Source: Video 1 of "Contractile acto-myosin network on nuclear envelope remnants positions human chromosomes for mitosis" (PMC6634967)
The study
The authors film live human U2OS cells entering mitosis and measure in 3D how widely the chromosomes are spread in space around and after nuclear envelope breakdown (NEBD), testing what influences this. The cells carry cdk1-as, a Cdk1 version blocked by 1NM-PP1; they are held in G2 with this drug, then washed to enter mitosis together.

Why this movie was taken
To compare chromosome positions in cells with microtubules and cells whose microtubules are depleted. Two panels, each one representative cell: left, Control (DMSO); right, Nocodazole (3.3 µM, depolymerises microtubules). Both also received the Wee1 inhibitor MK-1775 (0.5 µM) so that cells could enter mitosis. The greyscale signal is SiR-DNA, a DNA dye marking chromosomes; microtubules and the nuclear envelope are not shown. Small bright spots outside the chromosome area are not identified in the paper. The corresponding figure shows z-projections. Frames are 2 min apart, played at 600x speed; no clock is printed. About 13 distinct time points, many repeated in the file. Scale bar 10 µm.

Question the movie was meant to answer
How does the space occupied by the chromosomes change over time in early mitosis, if at all, and does this differ between the control and nocodazole-treated cell?

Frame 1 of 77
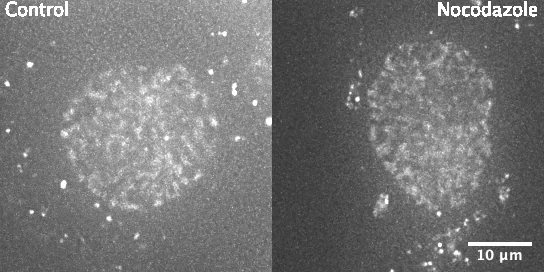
Each cell is a human U2OS cell at the very start of mitosis, its chromosomes beginning to condense while still spread through the whole nucleus. In G2, chromatin fills the nucleus and is partly tethered to the nuclear envelope and lamina. When Cdk1 becomes active, which here follows 1NM-PP1 washout with Wee1 inhibited, condensins compact the chromatin, and the lamina and pores are disassembled until the envelope breaks down. Chromosomes then meet the cytoplasm, where microtubules normally capture them at kinetochores and bring them to the spindle. The experiment asks whether the chromosomes' territory changes around this transition, and whether any change needs microtubules, which nocodazole should have removed from one cell.

In both cells, SiR-DNA shows a mottled network of short, ill-defined strands rather than separate rods, so condensation is probably at an early prophase stage. The chromatin keeps a smooth outline, with many patches lined up along the edge, as expected if it still lies against an intact envelope, though the envelope itself is unlabelled. The territories are similarly large, about 24 by 23 µm in the control and a longer 19 by 27 µm in nocodazole. Microtubule loss has therefore not obviously collapsed or dispersed the chromatin at this point; the difference in shape may simply be cell-to-cell variation.

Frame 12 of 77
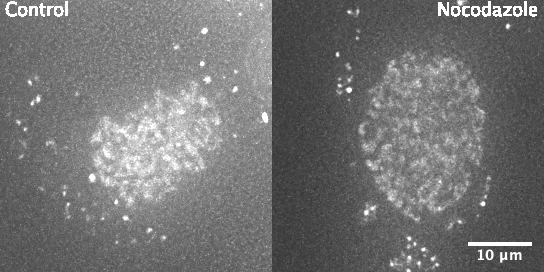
Within about 4 min, the control cell draws its chromosomes into a smaller territory, while the nocodazole cell has barely begun to change. The control chromatin narrows from roughly 24 by 23 µm to about 22 µm along an oblique axis and 15 µm across it, moderately at first and then further, and loses a little under 40% of its projected area. SiR-DNA becomes brighter as the chromatin packs together, though part of this could reflect a change of shape in depth.

The control outline loses its smooth curve and gains a shallow notch on one side, so the envelope has probably just broken down and no longer sets the boundary. Microtubules or motors pulling on the envelope could indent it, but an actin-based contraction or collapse of the nuclear volume would also fit.

The nocodazole chromatin stays near 20 by 26 µm with a smooth edge, losing only about 6% of its area, and its strands are slightly clearer, so condensation continues. This does not yet show that shrinkage needs microtubules, since this cell may simply not have reached NEBD.

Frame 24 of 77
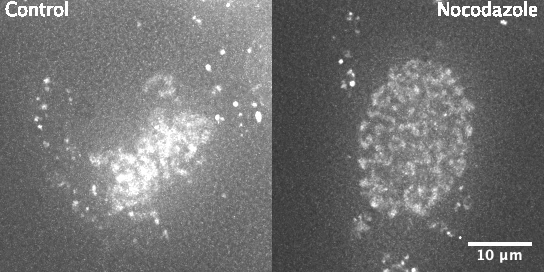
With its microtubules available, the control cell now appears to be sorting its chromosomes as well as gathering them, probably through kinetochore capture and early congression in prometaphase. Over about 4 min, the main mass narrows from about 15 µm to roughly 9 µm across while staying about 21 µm long. It also brightens, so chromosomes are crowding into a bar that could be an early plate seen from the side. A small group appears at one edge, first loosely and then 2–3 µm clear of the mass, with less chromatin straying on the other side. The gap opens mainly because the mass withdraws, while the group stays near where the nuclear edge first lay. These may therefore be peripheral chromosomes left behind as the mass contracts, or chromosomes held near a pole before congressing; the poles are unseen. Total spread falls less than the main mass does.

The nocodazole cell contracts only modestly, to about 18 by 25 µm and by about 11% in area, slightly more in the first 2 min. Its strands become thicker, separate clumps, so condensation proceeds without microtubules. Its edge turns slightly uneven, which could mean NEBD is near or just past, but the two cells still cannot be matched in stage.

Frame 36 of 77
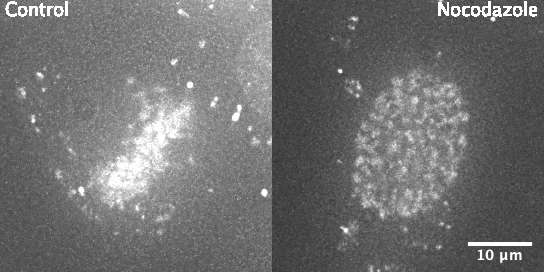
The control cell continues congression, bringing its outlying chromosomes back to the main mass. The group that lay 2–3 µm away first stretches into short strands pointing toward the mass. By 4 min it has largely merged with it, leaving a ragged shoulder. This supports the reading of chromosomes awaiting congression, probably moved by kinetochore motors such as CENP-E and by microtubule attachments. The bar narrows from about 9 to 6–7 µm but stays about 20 µm long, as expected for a forming metaphase plate seen edge-on. Compaction is now mainly along the presumed spindle axis, so it reflects alignment more than overall shrinkage. Faint signal on the opposite side may be chromosomes not yet aligned or unidentified spots.

The nocodazole cell forms no bar. Its chromatin stays about 18 µm wide and shortens slightly, from 25 to 24 µm, so its territory loses only about 7% of its area. The clumps stay separate and evenly spread. The chromosomes thus remain condensed and dispersed while their territory slowly tightens, but whether the envelope is still intact remains unknown.

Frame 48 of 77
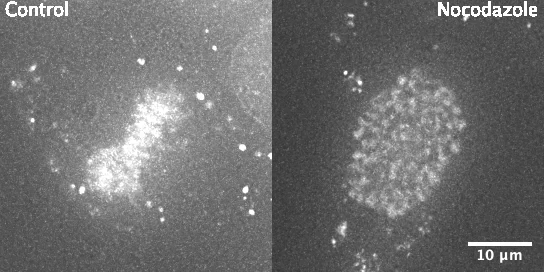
The control cell is now refining its plate rather than gathering chromosomes further. The ragged shoulder of late chromosomes shrinks over the first 2 min and is absorbed by 4 min, which supports the earlier congression reading. The bar stays about 20 µm long, but its middle tightens to roughly 5 µm while both ends remain broader, about 7–8 µm. Central chromosomes are probably held more firmly by balanced kinetochore pulling, with those at the rim still adjusting; a plate bent or twisted in depth would look similar. No two sister masses separate, so this is not anaphase.

The nocodazole cell keeps its chromosomes dispersed, but their territory is still shrinking at its earlier slow pace. Its area falls by about 8% to 305 µm², mostly in the second 2 min, and it now measures about 17 by 24 µm along its own tilted axes. The clumps remain distinct and evenly spaced, and the outline becomes slightly more angular, perhaps because the envelope has softened or gone. Without microtubules the chromosomes are drawn in together rather than sorted into a bar, but SiR-DNA alone cannot tell whether NEBD has occurred.

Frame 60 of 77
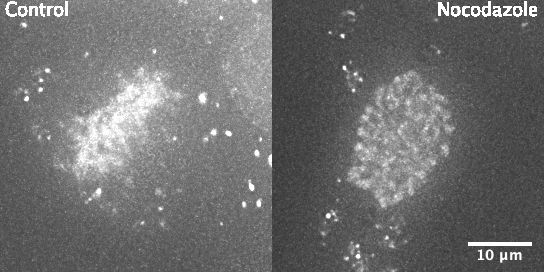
The control cell's plate loosens and shifts rather than tightening further, so its alignment is still dynamic. It first straightens as its ends come into line, then by 4 min has moved about 4 µm sideways. Its middle keeps to roughly 5 µm for the first 2 min and then widens to 7–8 µm, and one end spreads to about 10 µm, with fainter SiR-DNA and ragged edges. Spindle rotation or tilting would show more of the plate's face, and oscillating or incompletely attached chromosomes could also broaden it. Bleaching or focus may contribute to the dimming. No gap opens between two masses, so anaphase is not evident.

The nocodazole cell is now contracting faster. Its territory shrinks from about 17 by 24 to 15 by 22 µm and loses nearly a fifth of its projected area, with the second 2 min at least as fast as the first. The clumps crowd closer and one margin flattens into a corner, so this is a shift from slow tightening to a clear drawing-in of the chromosomes. Tension on the chromatin boundary, perhaps from actomyosin, could pull it inward without microtubules, but continued condensation or a softening envelope would also fit.

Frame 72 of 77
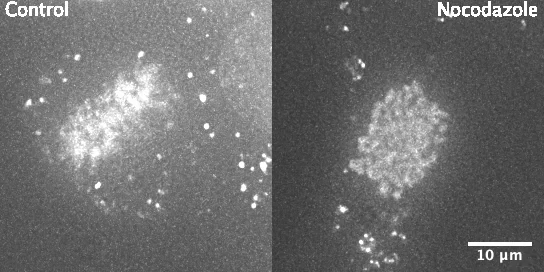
The nocodazole cell is now gathering its chromosomes quickly without building a plate. Its territory shrinks over both 2 min steps, faster in the second, from about 15 by 22 to 13 by 18 µm, losing over a quarter of its projected area. The clumps crowd together, and the margin becomes knobbly and notched as single chromosomes stick out, so NEBD has probably occurred. An actomyosin network around the former nucleus, pressing inward, is a plausible cause: in other U2OS cells such a network contracts after NEBD, and the chromosomes' volume falls even in nocodazole (PMC13258745). Further condensation, nuclear volume loss or elongation in depth could contribute, and neither actin nor the envelope is labelled.

The control cell holds its loosened plate, about 20 µm long and 7–9 µm wide. A fringe at one end flares at 2 min and partly draws back by 4 min, consistent with chromosomes still adjusting on the spindle. No sister masses separate.

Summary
As Cdk1 activates, condensins compact the chromosomes, the envelope normally breaks down, and microtubules gather chromosomes onto a spindle. Both cells began with prophase-like chromatin filling a smooth nuclear territory. By about 4 min the control cell had drawn its chromosomes inward and lost that smooth outline, probably around NEBD. By 8 min it had a bar with stray chromosomes alongside, which merged with the bar by 12–16 min, as in congression to a metaphase plate. The plate reached about 20 by 5 µm at its middle by 16–18 min, then loosened to 7–9 µm wide by 20–24 min, without visible anaphase.

The nocodazole cell kept its chromosomes as distinct, evenly spread clumps, but built no plate. Its territory shrank slowly but without stopping for about 14 min, from about 430 to 325 µm² in projection. It then shrank increasingly fast, to about 180 µm² (13 by 18 µm) by 24 min, when its margin was knobbly. Forces other than microtubules, possibly actomyosin, could explain this.

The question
The movie answers partly. The space occupied by chromosomes falls in both cells, so shrinkage can occur with microtubules depleted, assuming nocodazole worked. In the control, early shrinkage (frames 1–12, a little under 40% of the projected area) passes quickly into plate formation (frames 24–48), so it mixes gathering with spindle alignment. In nocodazole, each 4 min step removes about 6–11% of the area up to frame 48, then about 19% (frames 48–60) and 28% (frames 60–72). Overall, area falls by between 55 and 60% and is still falling at the end.

The timing differs, but NEBD is not marked, so the rates cannot be compared at matched stages. One cell per condition, seen in projection, gives no 3D volume, and nothing here identifies the force. Elsewhere in the same study, another nocodazole cell (Video 6) also shrinks to about half its projected area, but a cell that also received the myosin II inhibitor pnBB shrinks by only about a fifth. That favours actomyosin, again from single cells.

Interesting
1. The nocodazole cell's fast contraction comes some 15–20 min after the control's. Microtubule loss may delay mitotic entry or NEBD, since nocodazole delays envelope disassembly in other human cells (PMC8014196), or this cell may simply have started later. Confidence is low. Timing NEBD with a nuclear import reporter or lamin marker in many cells would test it.

2. The control plate widens after its tightest point, with a ragged end and no anaphase. Spindle rotation or unstable attachments could explain this, perhaps encouraged by Wee1 inhibition. Another control cell in the study (Video 5) widens slightly too, so it may be ordinary variation. Cohesion fatigue is unlikely so soon, since that scattering follows mitoses at least twice the normal length (PMC3149067). I am moderately sure of the widening, not of its cause. Labelling kinetochores and spindle poles in 3D, with and without MK-1775, would separate these.

3. Small bright spots form a loose arc beside the control plate (frames 24 and 36), with a space between. They may be dye-containing organelles kept out of the spindle region, or sitting near the former nuclear boundary. Confidence is low. Co-labelling lysosomes, microtubules and nuclear envelope membrane would show which.

